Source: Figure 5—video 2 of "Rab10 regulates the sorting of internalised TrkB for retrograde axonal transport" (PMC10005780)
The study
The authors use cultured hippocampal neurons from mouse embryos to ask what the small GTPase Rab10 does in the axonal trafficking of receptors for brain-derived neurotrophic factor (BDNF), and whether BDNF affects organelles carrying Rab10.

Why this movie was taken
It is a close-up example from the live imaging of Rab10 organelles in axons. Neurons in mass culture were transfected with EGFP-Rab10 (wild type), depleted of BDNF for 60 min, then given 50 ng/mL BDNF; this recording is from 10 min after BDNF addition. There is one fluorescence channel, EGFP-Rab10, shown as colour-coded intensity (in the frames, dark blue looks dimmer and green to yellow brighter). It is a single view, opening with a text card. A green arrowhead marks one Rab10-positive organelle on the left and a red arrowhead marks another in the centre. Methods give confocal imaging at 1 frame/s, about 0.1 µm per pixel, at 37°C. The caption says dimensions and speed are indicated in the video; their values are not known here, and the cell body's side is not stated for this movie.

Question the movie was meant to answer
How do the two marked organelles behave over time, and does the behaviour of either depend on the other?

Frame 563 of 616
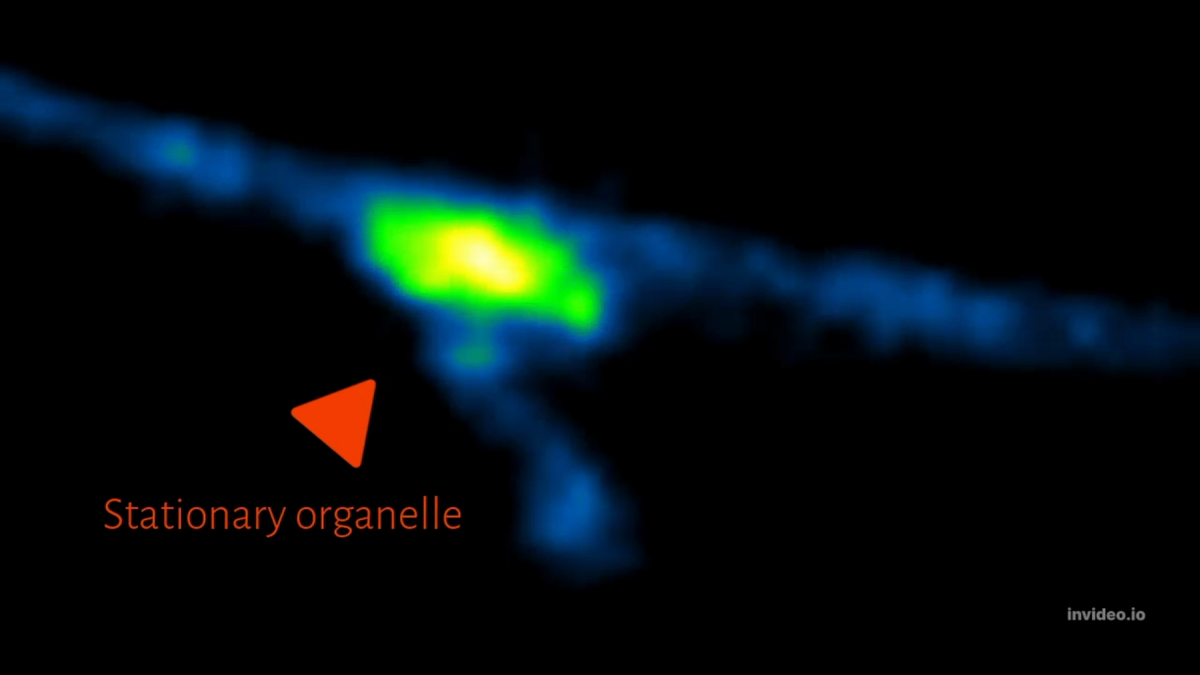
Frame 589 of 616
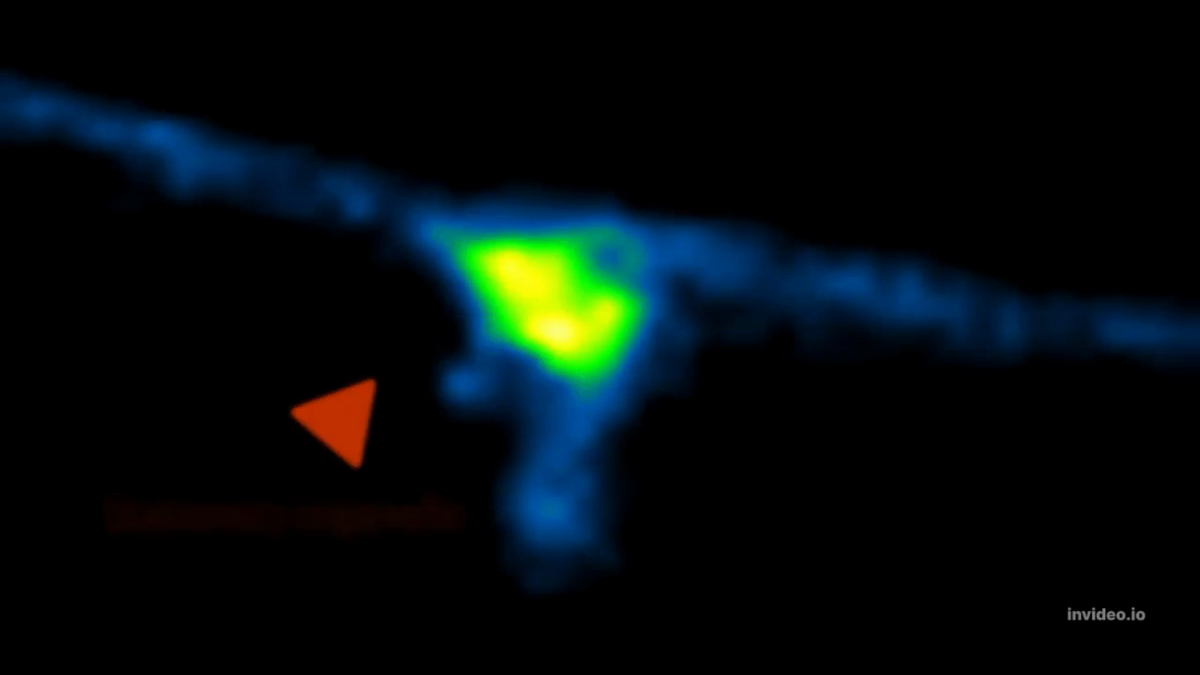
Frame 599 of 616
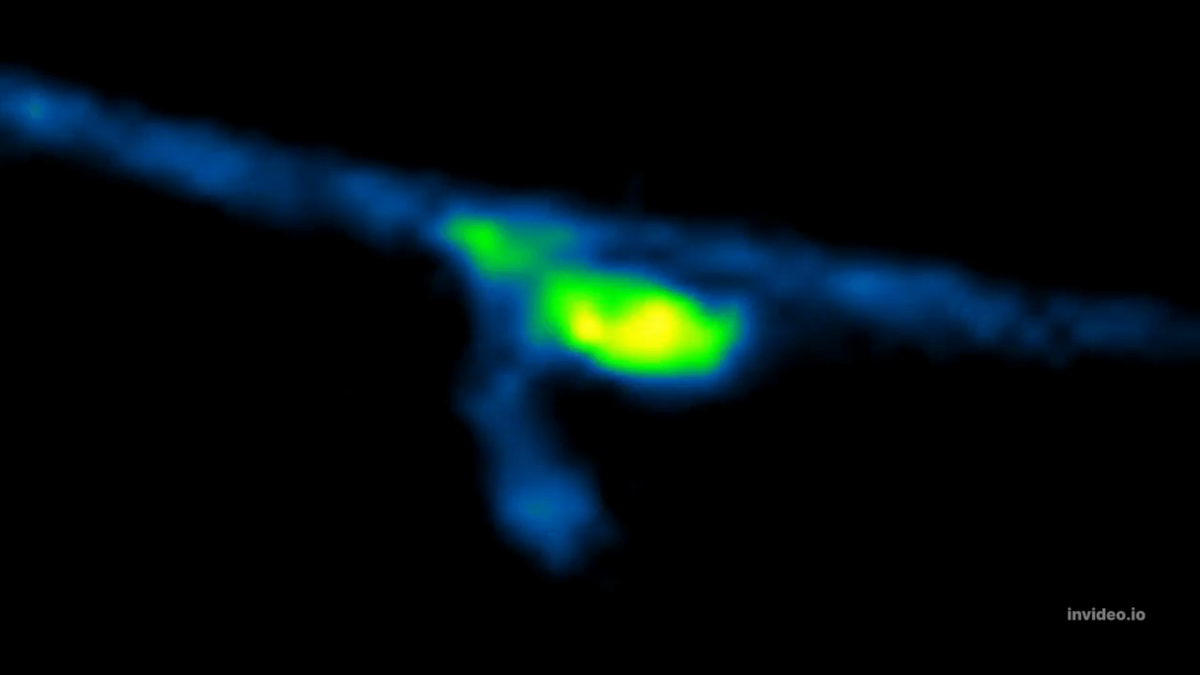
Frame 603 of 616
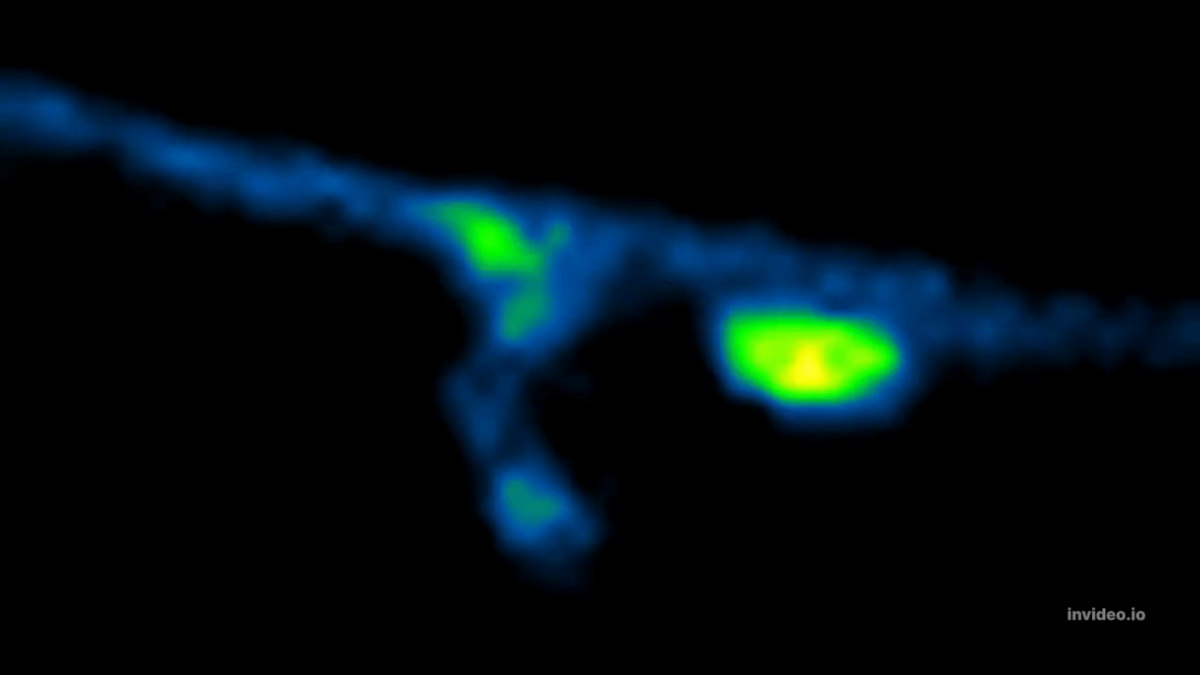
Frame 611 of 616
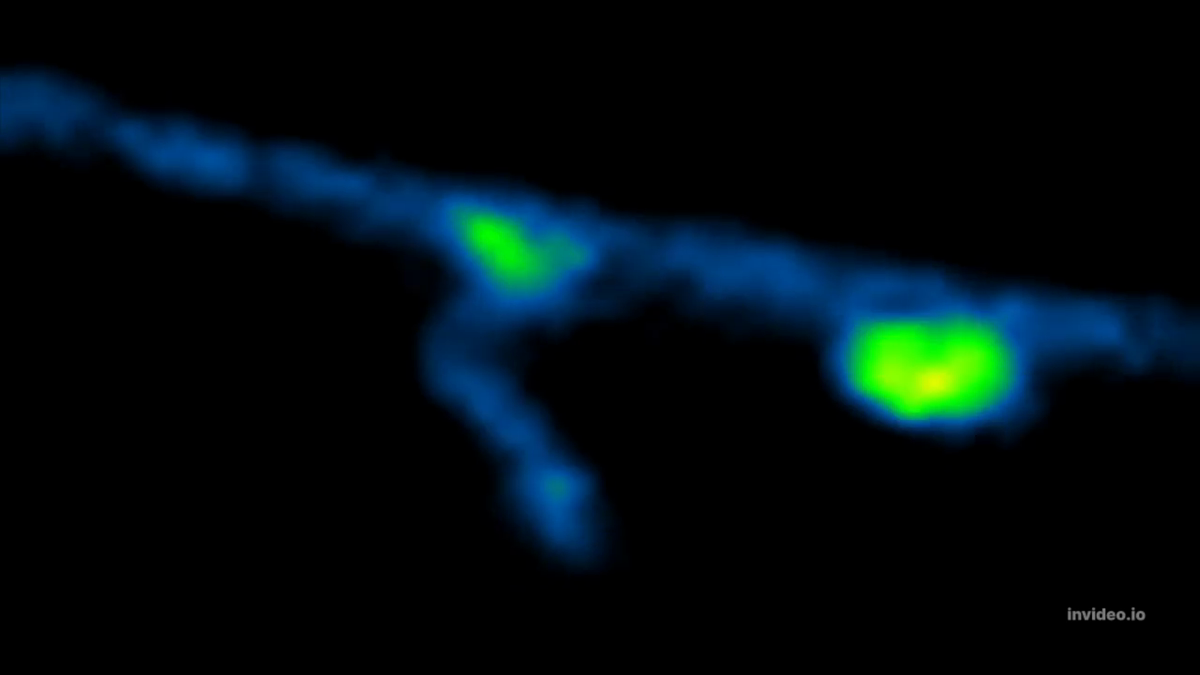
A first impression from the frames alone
The branch root is apparently carried along the axon by the passing cargo and then returns. Seen: as the mass crosses, the stalk hooks and then joins the axon well ahead of its former root (581-589), while a small faint bud stays near the old root. By 598-603 the stalk again runs from about its original root, and the tip has moved much less. Inference: cargo that distends the axon may drag or shear the branch base, which then recoils elastically. Alternatively there are two processes (old bud and new stalk), or the displaced stalk is a Rab10 membrane tubule drawn out of the organelle. Transport is usually treated as moving on a fixed scaffold; an organelle that deforms a branch by nearly a micrometre would be a clear mechanical effect of cargo on neurite shape.

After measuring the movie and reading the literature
Side-branch base shifts but is not carried
In one recorded encounter, the base of a thin side process on a nerve fibre moved about one micrometre while a large Rab10 organelle was stalled at the junction and swung back as the organelle left in the other direction, so it was not carried along, although whether the stalled organelle caused the shift cannot be told.

What cannot be settled comes first: there is one passage, one side process and one Rab10 channel. No membrane label, z-stack or second passage exists, so the cause of the movement is untested.

The axon bears a short side process: a bright bud near the axon (the authors' 'stationary organelle'), a thin stalk and a blob-like tip. The first reader proposed that the passing organelle carries the root along and that it then recoils.

The shape change is real. From frame 563 to 581 the upper stalk sweeps forward, meeting the axon flank 0.9-1.2 µm ahead of the bud, and by 597-603 it is back. The tip moves much less. The sweep is continuous, and drift does not explain it.

Carriage does not fit. In the one passage, the stalk advances 119 px while the organelle is stalled (2 px net), then goes back 119 px while the organelle advances 337 px (r = -0.89). The bud stays in place in 10 of 10 frames, so whatever moved was not the whole root.

Is it ordinary sway? Partly. The lower stalk ranged over 1.1 µm before the encounter, and at 495-499, with the organelle about 3 µm away, a faint stalk already met the axon 0.7-0.9 µm ahead of the bud. But a test made for this report went against a full match: a forward base appears in 4 of 98 earlier sampled frames and 11 of 11 during the event, and no well-lit earlier frame (0 of 41 at one height, 0 of 67 at another) reaches the event position. The stalk is brightened by Rab10 during the event and often too dim to detect before, which may account for part of the contrast.

I therefore favour, at about even odds, a swaying filopodium-like process made conspicuous by Rab10 membrane bulging into its base (579-587). A local effect of the stalled organelle, holding or pulling the base, is a serious alternative (about 30%): its protrusion reached that position before the stalk did, and the timing coincides. Against it, the bright edge receded while the stalk advanced.

Sweeping filopodia are known (PMC8960877), as is axon widening around cargo (PMC7105375; PMC11661087). What is left as new is one coincidence. The paper reports only partial merging of the two organelles, and Figs 4, 5, 8 and the Fig. 5 supplement do not show the process. Neither other movie can test it. Repeated passages with a membrane label in z-stacks, compared with sway without cargo, would decide.

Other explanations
1. Local, non-carrying effect of the stalled organelle, about 30%: its swelling or leading protrusion holds or pulls the stalk base and lets go on leaving. For: 11 of 11 versus 4 of 98; the bright protrusion reached x ~590 at 557-563, before the stalk arrived (573); r = 0.60 in 557-573. Against: bright edge recedes while the stalk advances; sway without cargo; 1 event.
2. Two fully separate processes overlapping or changing focus, about 10%. For: both seen together, bud fixed. Against: continuous sweep; afterwards one bent stalk runs past the bud's place.
3. Rab10 membrane tubule drawn from the organelle, about 9%. For: green tongue at 579-587. Against: stalk and tip existed from the start.
4. Root carried along by the moving organelle, then elastic recoil (first reader), about 3%. Against: 1 of 1 passage has the wrong timing and opposite direction; bud fixed. No recoil fit was done.
5. Drift or splice: rejected.

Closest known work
PMC8960877 (opened), nearest for the motion: filopodia sweep about their base, bend, buckle and rotate over seconds to minutes, including in neurons. Differs: here the upper stalk moves more than the tip, on an axon shaft, beside a stalled organelle.
PMC7105375 (opened), nearest for the mechanics: discusses axon diameter increasing on cargo trafficking and returning after cargo moves, via myosin II. PMC11661087 (opened): 'traveling pearls'; cites actin rings expanding as large cargo passes. Differ: radial widening; no branch-root displacement in the passages read.
PMC7563147 (opened): review of radial contractility. PMC2696597 (BDNF and axonal filopodia): search hit only.
Left as new: only the single coincidence of a stalled organelle with a ~1 µm forward shift of a side-process base; searches found no report of it.

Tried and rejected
Drift, dim frame 595 and duplicate frames do not explain the shift. Simple alternation of two processes: the sweep is continuous. Carriage: r = -0.89 during crossing. My earlier claim that the process 'swayed much the same way' before was tested and narrowed: 4 of 98 versus 11 of 11, and no well-lit earlier frame reaches the event position. Not run: elastic-recoil fit (about 10 sampled points, organelle overlapping the root); membrane label, z-stack and repeat passages (not available).

